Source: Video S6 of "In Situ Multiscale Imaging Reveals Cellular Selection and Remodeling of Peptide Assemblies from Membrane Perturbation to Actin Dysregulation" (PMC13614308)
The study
The authors add a synthetic peptide, NBD-L4pY, to cultured human osteosarcoma cells (Saos-2). Phosphatases can remove its phosphate group, and the peptide can self-assemble. They use electron microscopy, light microscopy and biochemistry to ask what structures it forms and how these relate to cell components.

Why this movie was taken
It is part of the live-cell light microscopy of peptide and actin. Cells were prestained with Actin Tracker (filamentous actin; apparently the red channel) and treated with NBD-L4pY, whose NBD group is an aggregation-sensitive fluorescent probe (apparently green; bright overlap looks yellow). The dose is probably 400 µM, as given in the related figure legend. Imaging is by structured illumination microscopy (SIM). Single merged panel; printed clock 0.0 to 30.0 min, 61 frames, so about 0.5 min apart if evenly spaced. Scale bar 10 µm. Whether time 0 is exactly peptide addition is not stated.

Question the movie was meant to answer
Where does peptide signal appear over time relative to filamentous actin, and does the actin organisation change or stay the same?

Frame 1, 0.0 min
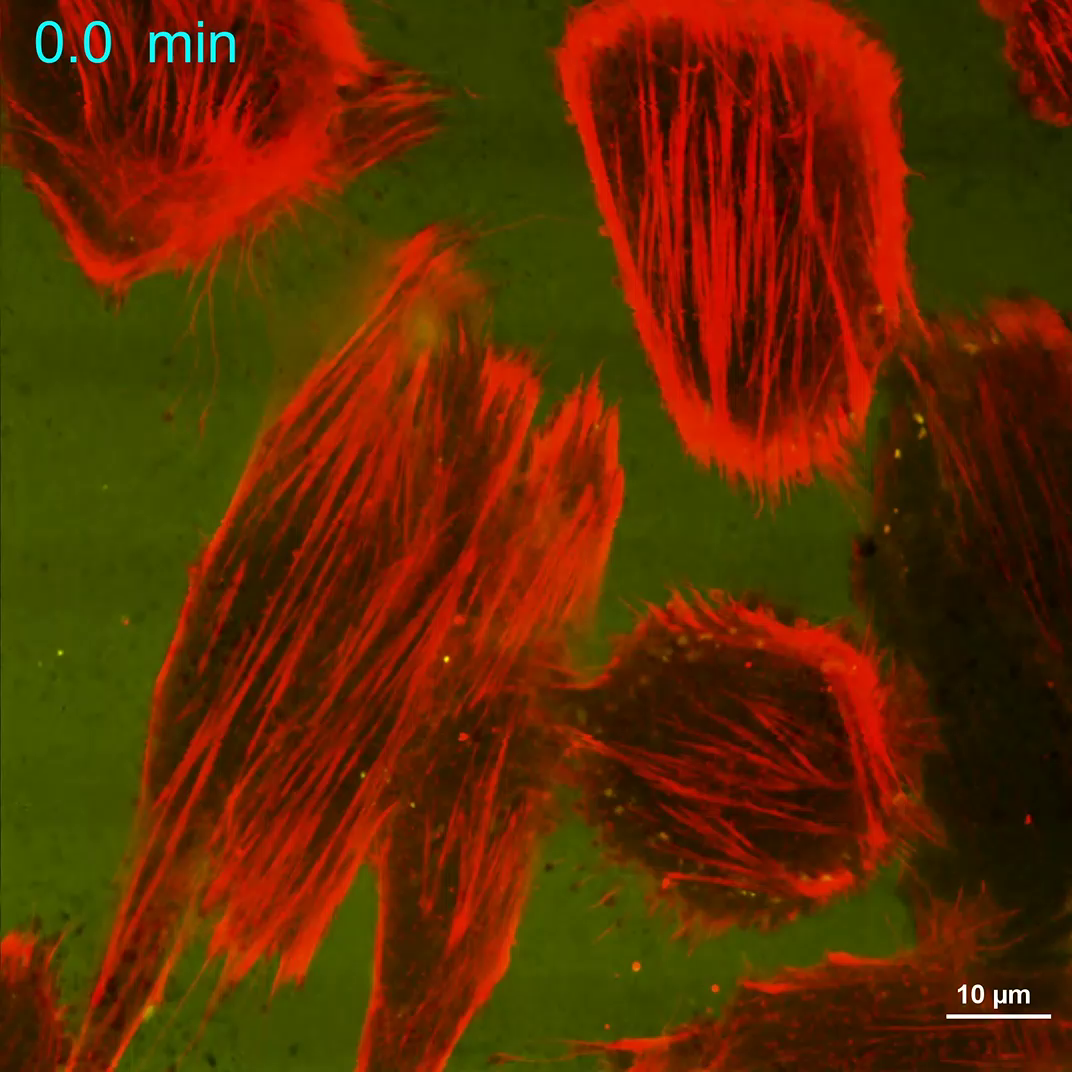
These Saos-2 osteosarcoma cells are spread and under tension, and the peptide is still mostly outside them. Actin Tracker shows parallel stress fibres running the length of the elongated cells, dense actin bands around the margins, and short spikes at the edges, with thin fibres trailing from the upper-left cell. In adherent cells generally, myosin II pulls on such bundles, and focal adhesions anchor them to the substrate. The large cell at the right stains only weakly, through less filamentous actin, poorer dye loading or its position relative to the focal plane.

Saos-2 cells are known to carry abundant alkaline phosphatase on the outer face of the plasma membrane. Removing the phosphate from NBD-L4pY should make it less charged and more prone to assemble, and NBD brightens in the less watery environment of an assembly. The experiment therefore asks where assemblies form, and whether actin guides them, is rearranged by them, or is unaffected.

Diffuse NBD signal already fills the medium, so peptide is probably present, while the cell interiors remain dark: little has entered or assembled there. Sparse puncta near the margins of the rounded cell and the weakly stained cell could be early surface assemblies, endocytic vesicles or autofluorescent granules. No NBD-bright filaments follow the stress fibres yet.

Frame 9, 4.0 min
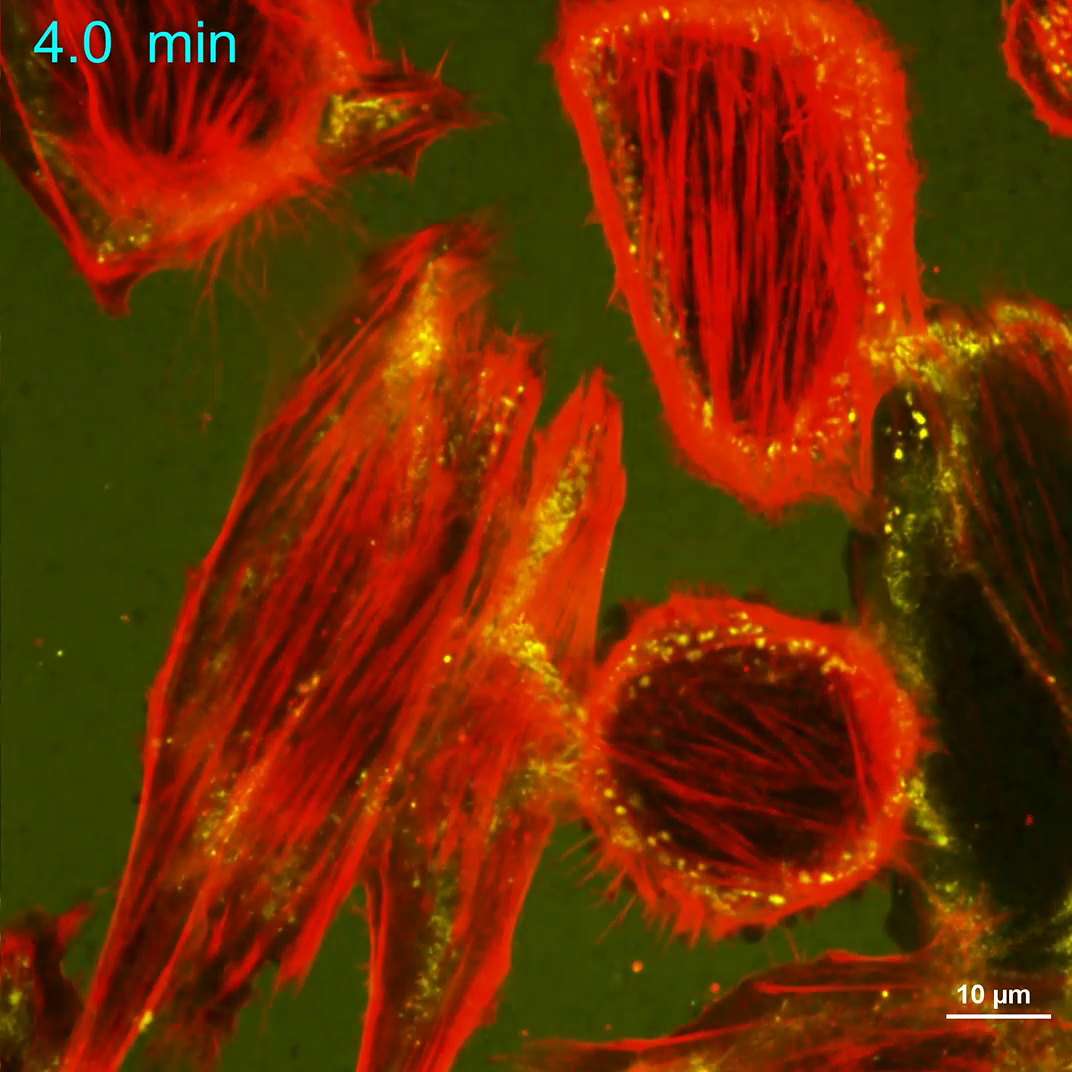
The cells are concentrating NBD-L4pY into bright deposits within minutes. Puncta brighten from 0.5 min onward, forming a bead-like ring inside the rounded cell's margin and patches in the elongated cells and at cell contacts. Growth around some of the original puncta makes autofluorescence alone a poor explanation. Surface phosphatase probably converts peptide locally, with assemblies staying at the membrane or entering endocytic vesicles; this single plane cannot separate these. NBD in the medium dims, through depletion, bleaching or display scaling.

The deposits mostly lie between or beside stress fibres rather than tracing them, so F-actin is not an obvious template so far. Many stress fibres persist, but the edges reorganise: mainly between 2.5 and 3.5 min, the rounded cell replaces its spiky upper margin with a smooth, thick actin rim, and the upper cell's rim broadens. Cortical contraction with edge retraction is plausible, though a focus shift could contribute. Because NBD deposits come first, peptide may trigger this, but handling or light stress could too.

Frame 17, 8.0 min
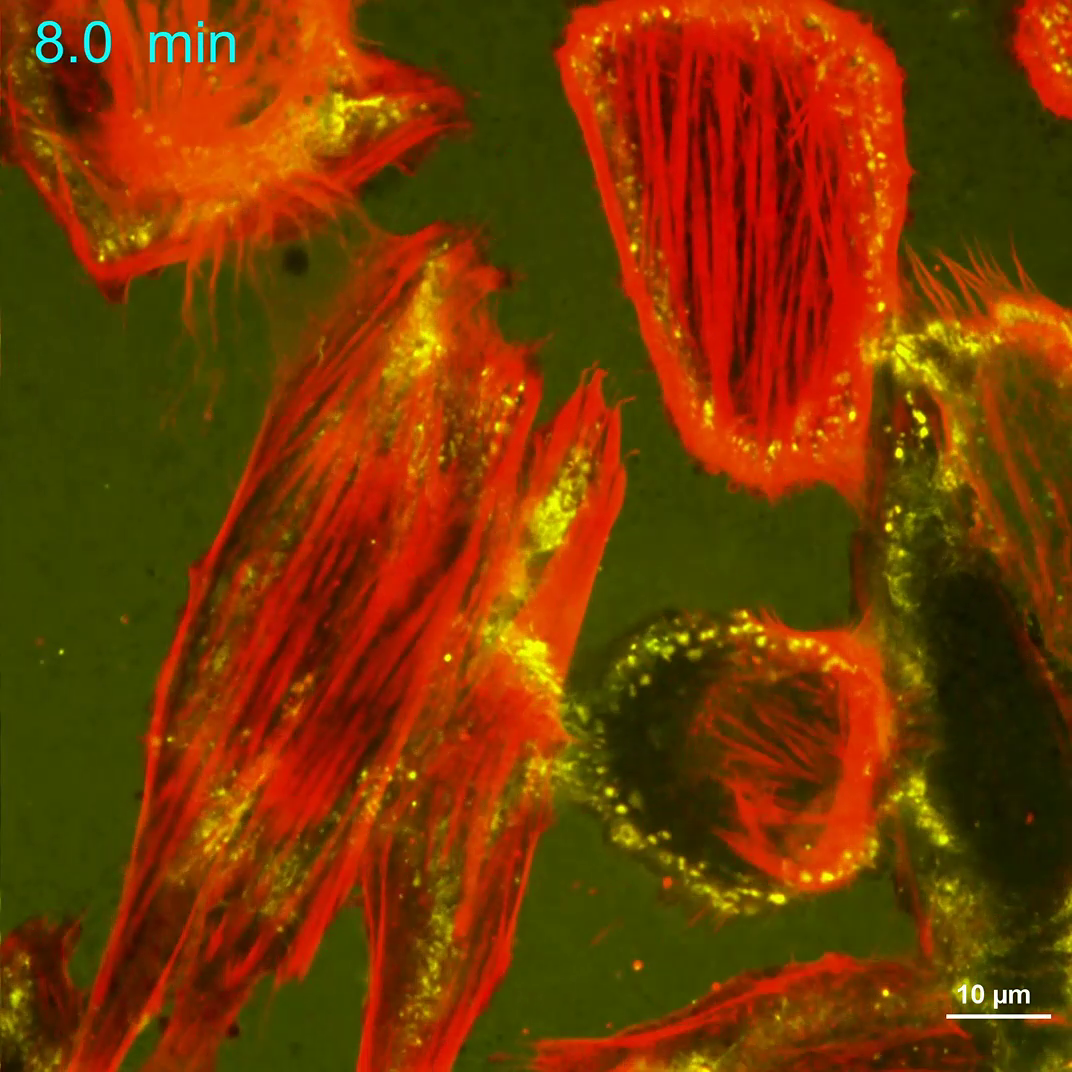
The rounded cell's actin network pulls away from one side while its NBD-L4pY deposits stay put, and NBD then enters the space it leaves. The actin band nearest the elongated cells creeps inward from about 4.5 min, then moves quickly as a coherent arc, about 10 µm by 7.0 min, before fraying and fading. This suggests myosin-driven contraction after cortex-membrane links fail, followed by some disassembly; depolymerisation alone would not shift the band.

The deposits keep the former outline, so they need no underlying F-actin and probably sit on membrane, in vesicles or on matrix. The vacated area is still darker than the medium, so the cell body probably remains, but its NBD roughly doubles after 5.5 min, to half the medium's level. The upper cell's interior stays dark, so this is not a general display change. Peptide is probably leaking through the membrane or being taken up, after detachment had begun.

The upper-left cell's fibres thicken into a dense mass while diffuse NBD fills its interior almost to the medium's level. NBD also spreads into the weakly stained cell's upper part, which gains marginal spikes. The elongated and upper cells keep their stress fibres.

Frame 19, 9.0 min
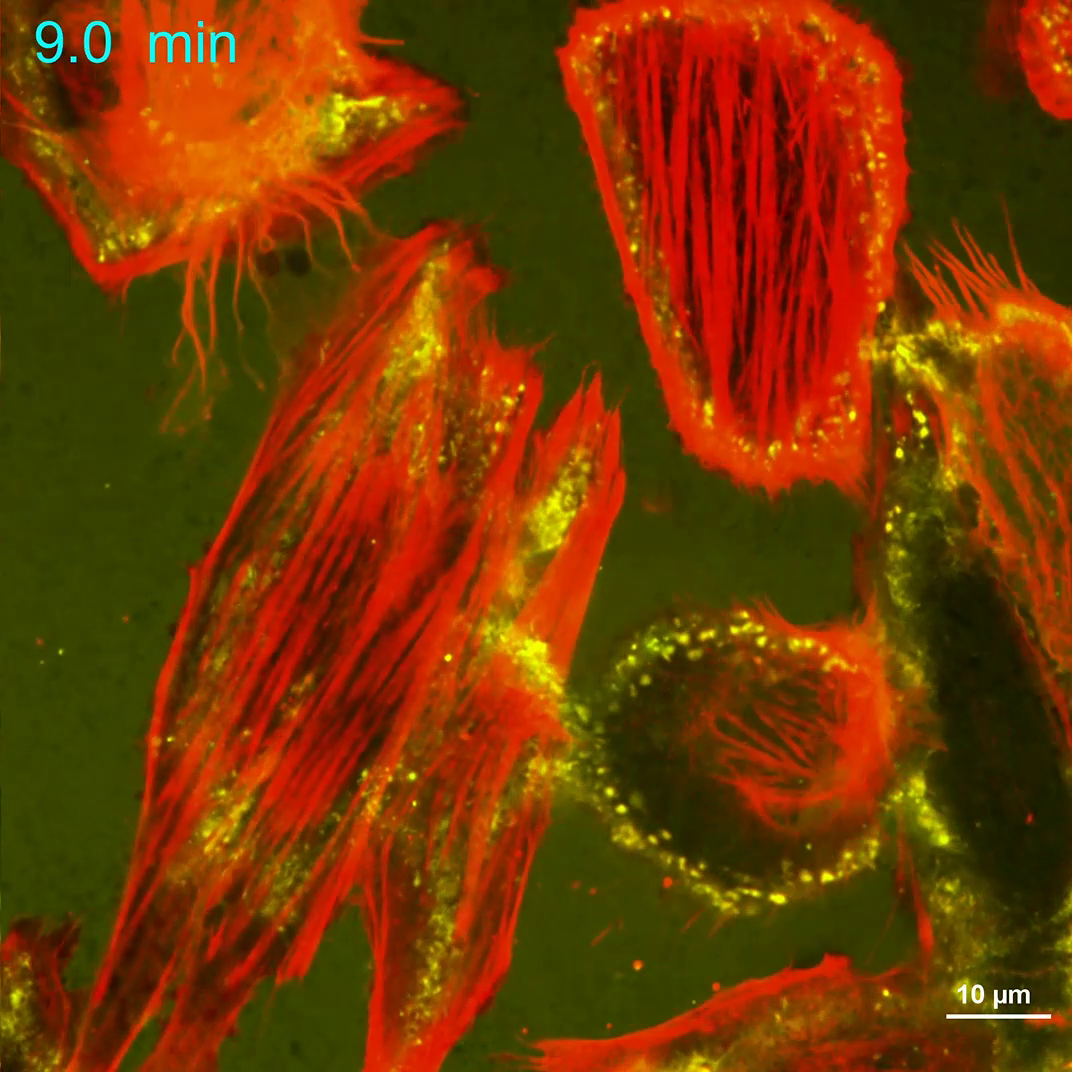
The rounded cell's contracting actin network now lets go along its lower margin too. Between 8.0 and 9.0 min the lower arc moves inward by roughly 5 µm, breaks into thinner strands and dims, leaving behind the row of NBD-L4pY puncta it had touched. The actin converges on the side facing the weakly stained cell, probably where it is still anchored. The puncta again hold position, strengthening the case that they are attached to membrane, vesicles or matrix rather than to this actin.

Detachment may not be unique to this cell. Beside the cell at the upper right corner, a dim, NBD-excluding bulge appears by 8.5 min outside its actin edge, consistent with a bleb. The upper-left cell's trailing fibres sharpen and look more numerous, as retraction fibres might, though a local height change could also reveal them. The upper and elongated cells keep their stress fibres, and NBD still does not trace them, so global actin loss or defocus is unlikely.

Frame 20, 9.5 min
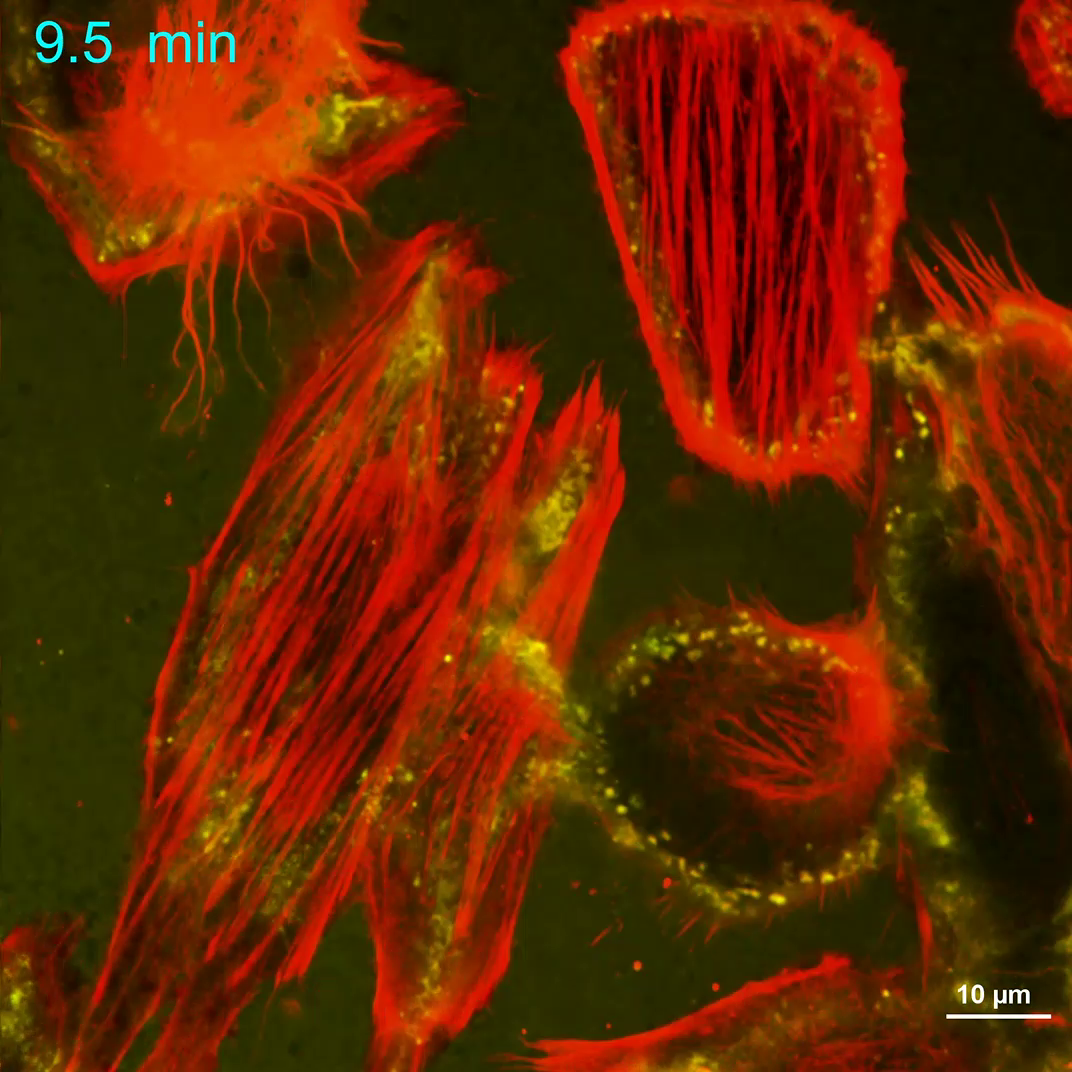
The rounded cell's contraction has slowed or paused: its gathered actin network and curved lower arc shift by well under 1 µm in this half minute. The remaining strands still converge on the side facing the weakly stained cell, which fits a network held there by surviving attachments. Fine actin spikes now show more clearly just outside the NBD-L4pY puncta along the upper and lower margins. They are probably retraction fibres or small protrusions, so some edge actin seems to have outlasted the main band's detachment, although sharper focus could also have revealed them.

NBD and actin signals drop together in every cell and in the medium, in a single step, while the puncta keep their arrangement. Transfer of peptide from medium to cells should not dim both, and bleaching would be gradual, so this is a change in acquisition or display rather than dissolving assemblies. Stress fibres in the upper and elongated cells persist, still without matching NBD filaments.

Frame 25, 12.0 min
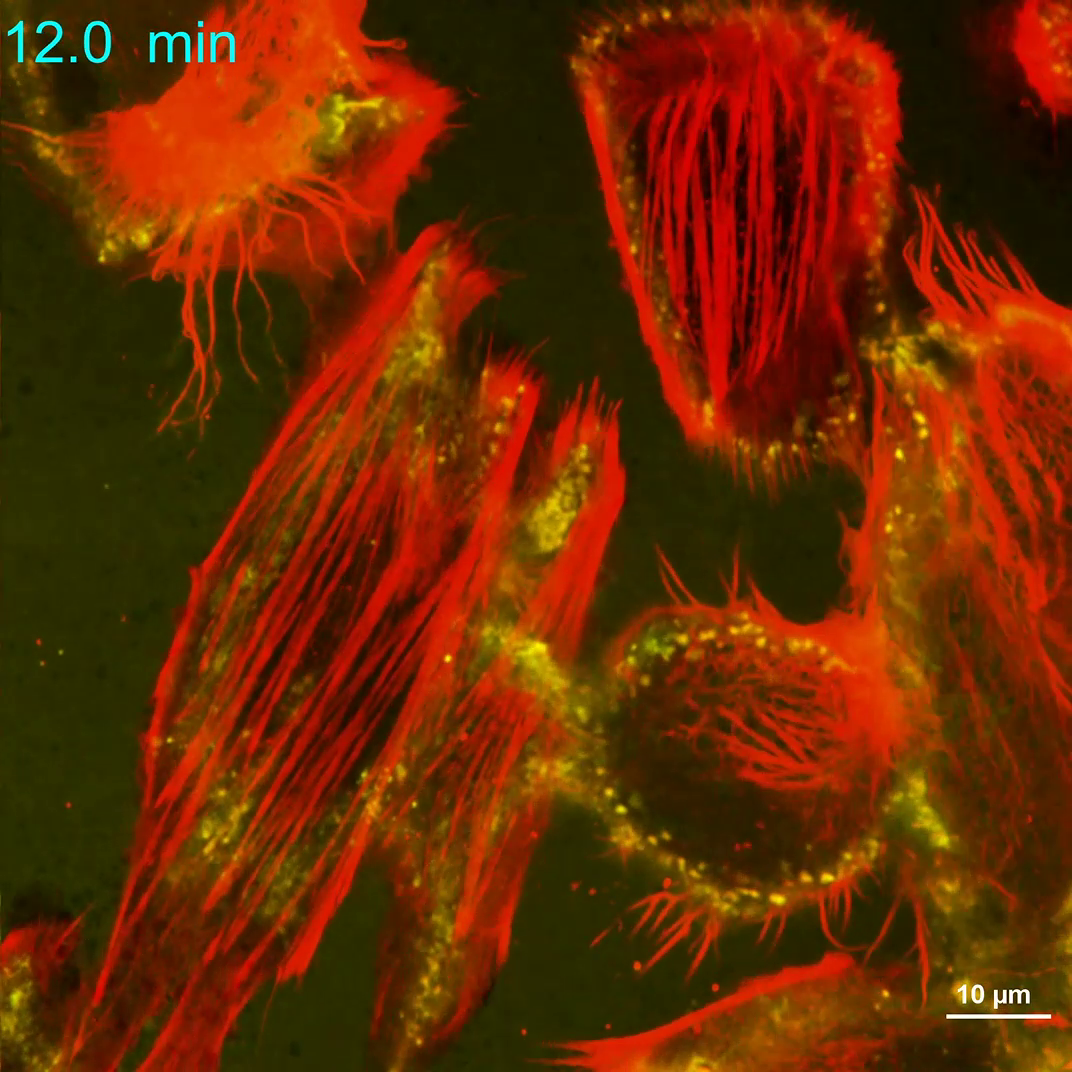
The upper cell's actin now detaches from its edge, repeating what the rounded cell did minutes earlier. From about 11.0 min, stress fibres and the marginal band withdraw from its lower corner beside the neighbouring cell. By 12.0 min the upper margin has also let go, leaving NBD-L4pY puncta along the former outline. Since loss starts at one corner while the side bands persist, local failure of anchorage under myosin tension is likelier than uniform depolymerisation. Its emptied end stays much darker than the medium, so here actin leaves without obvious NBD entry. The upper-left cell also loses its lower-left marginal band by 12.0 min, again leaving puncta behind.

The weakly stained cell changes most in signal: fibres emerge across its formerly dark lower interior, actin signal roughly tripling since 9.5 min, as NBD there also rises toward the medium's level. It was not simply poor in actin. A membrane leak admitting peptide and unbound dye, or the cell settling into the focal plane, could explain both. The rounded cell's spikes lengthen by a few micrometres while its puncta stay put, through filopodia-like growth or the same effects. The elongated cells mostly keep their stress fibres, without matching NBD filaments.

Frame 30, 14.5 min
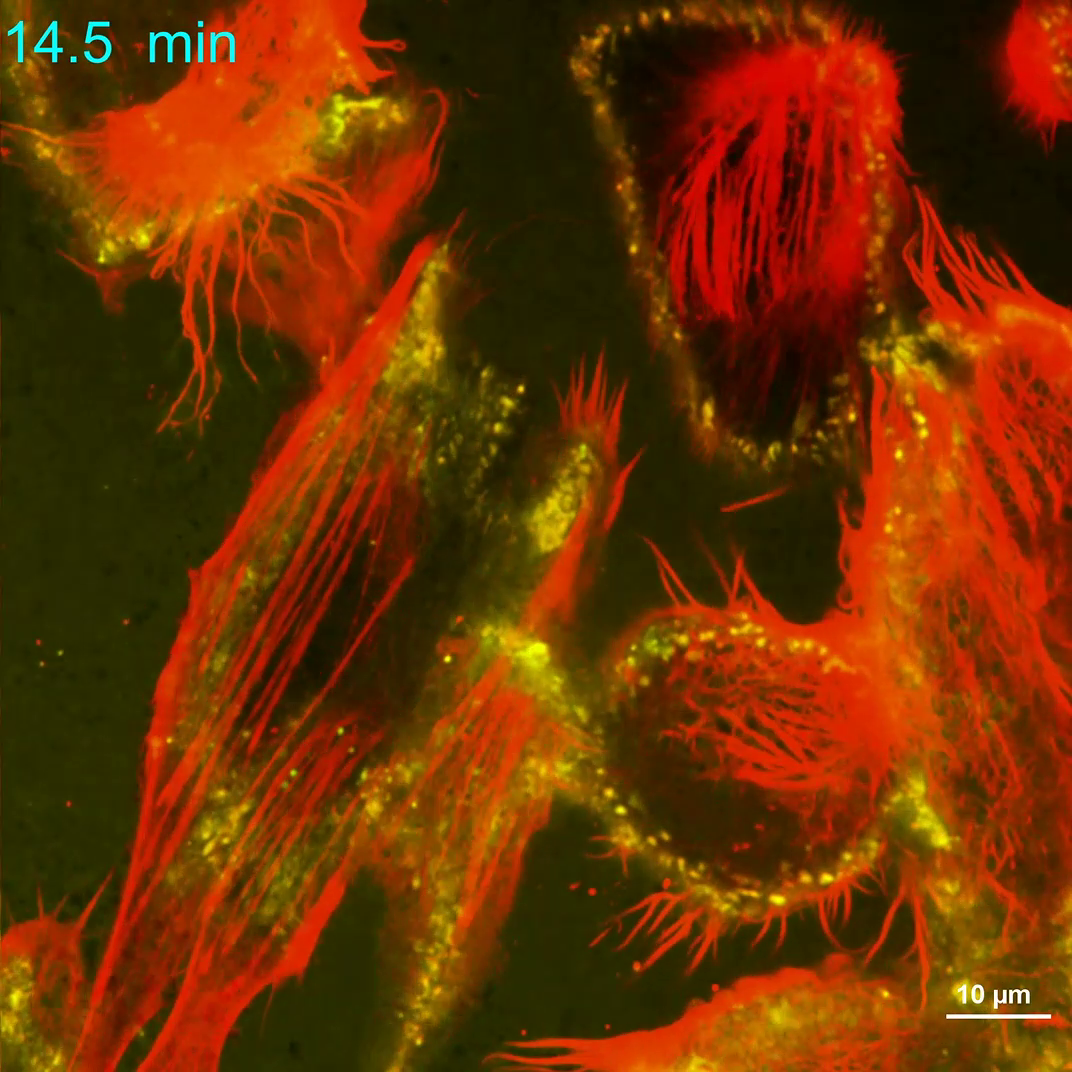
The elongated cell, which had resisted until now, loses its anchorage abruptly. The stress-fibre bundle on its side facing the rounded cell slips from its upper tip by 12.5 min, then shortens by roughly 17 µm in the next half minute. It slows, gathers into a blunt arc and largely fades by 14.5 min. This fast-then-slow retreat resembles recoil of prestressed cables after their end attachments fail, with disassembly following. The neighbouring bundle also thins and withdraws, while spikes persist or regrow at its tip.

Diffuse NBD-L4pY appears in the area this bundle leaves, nearly matching the medium by 14.5 min, as it now does in the rounded cell. The upper cell's side band releases by 13.0 min and its network contracts toward the upper right corner, yet its emptied lower end stays much darker than the medium. Bulk NBD entry therefore is not required for actin to detach, although smaller leaks could be missed.

Puncta stay along the old outlines; those at the elongated cell's tip form short, aligned streaks, possibly marking former adhesions or ventral membrane. The rounded cell's network barely moves, arguing against drift; peptide causation remains untested without an untreated control.

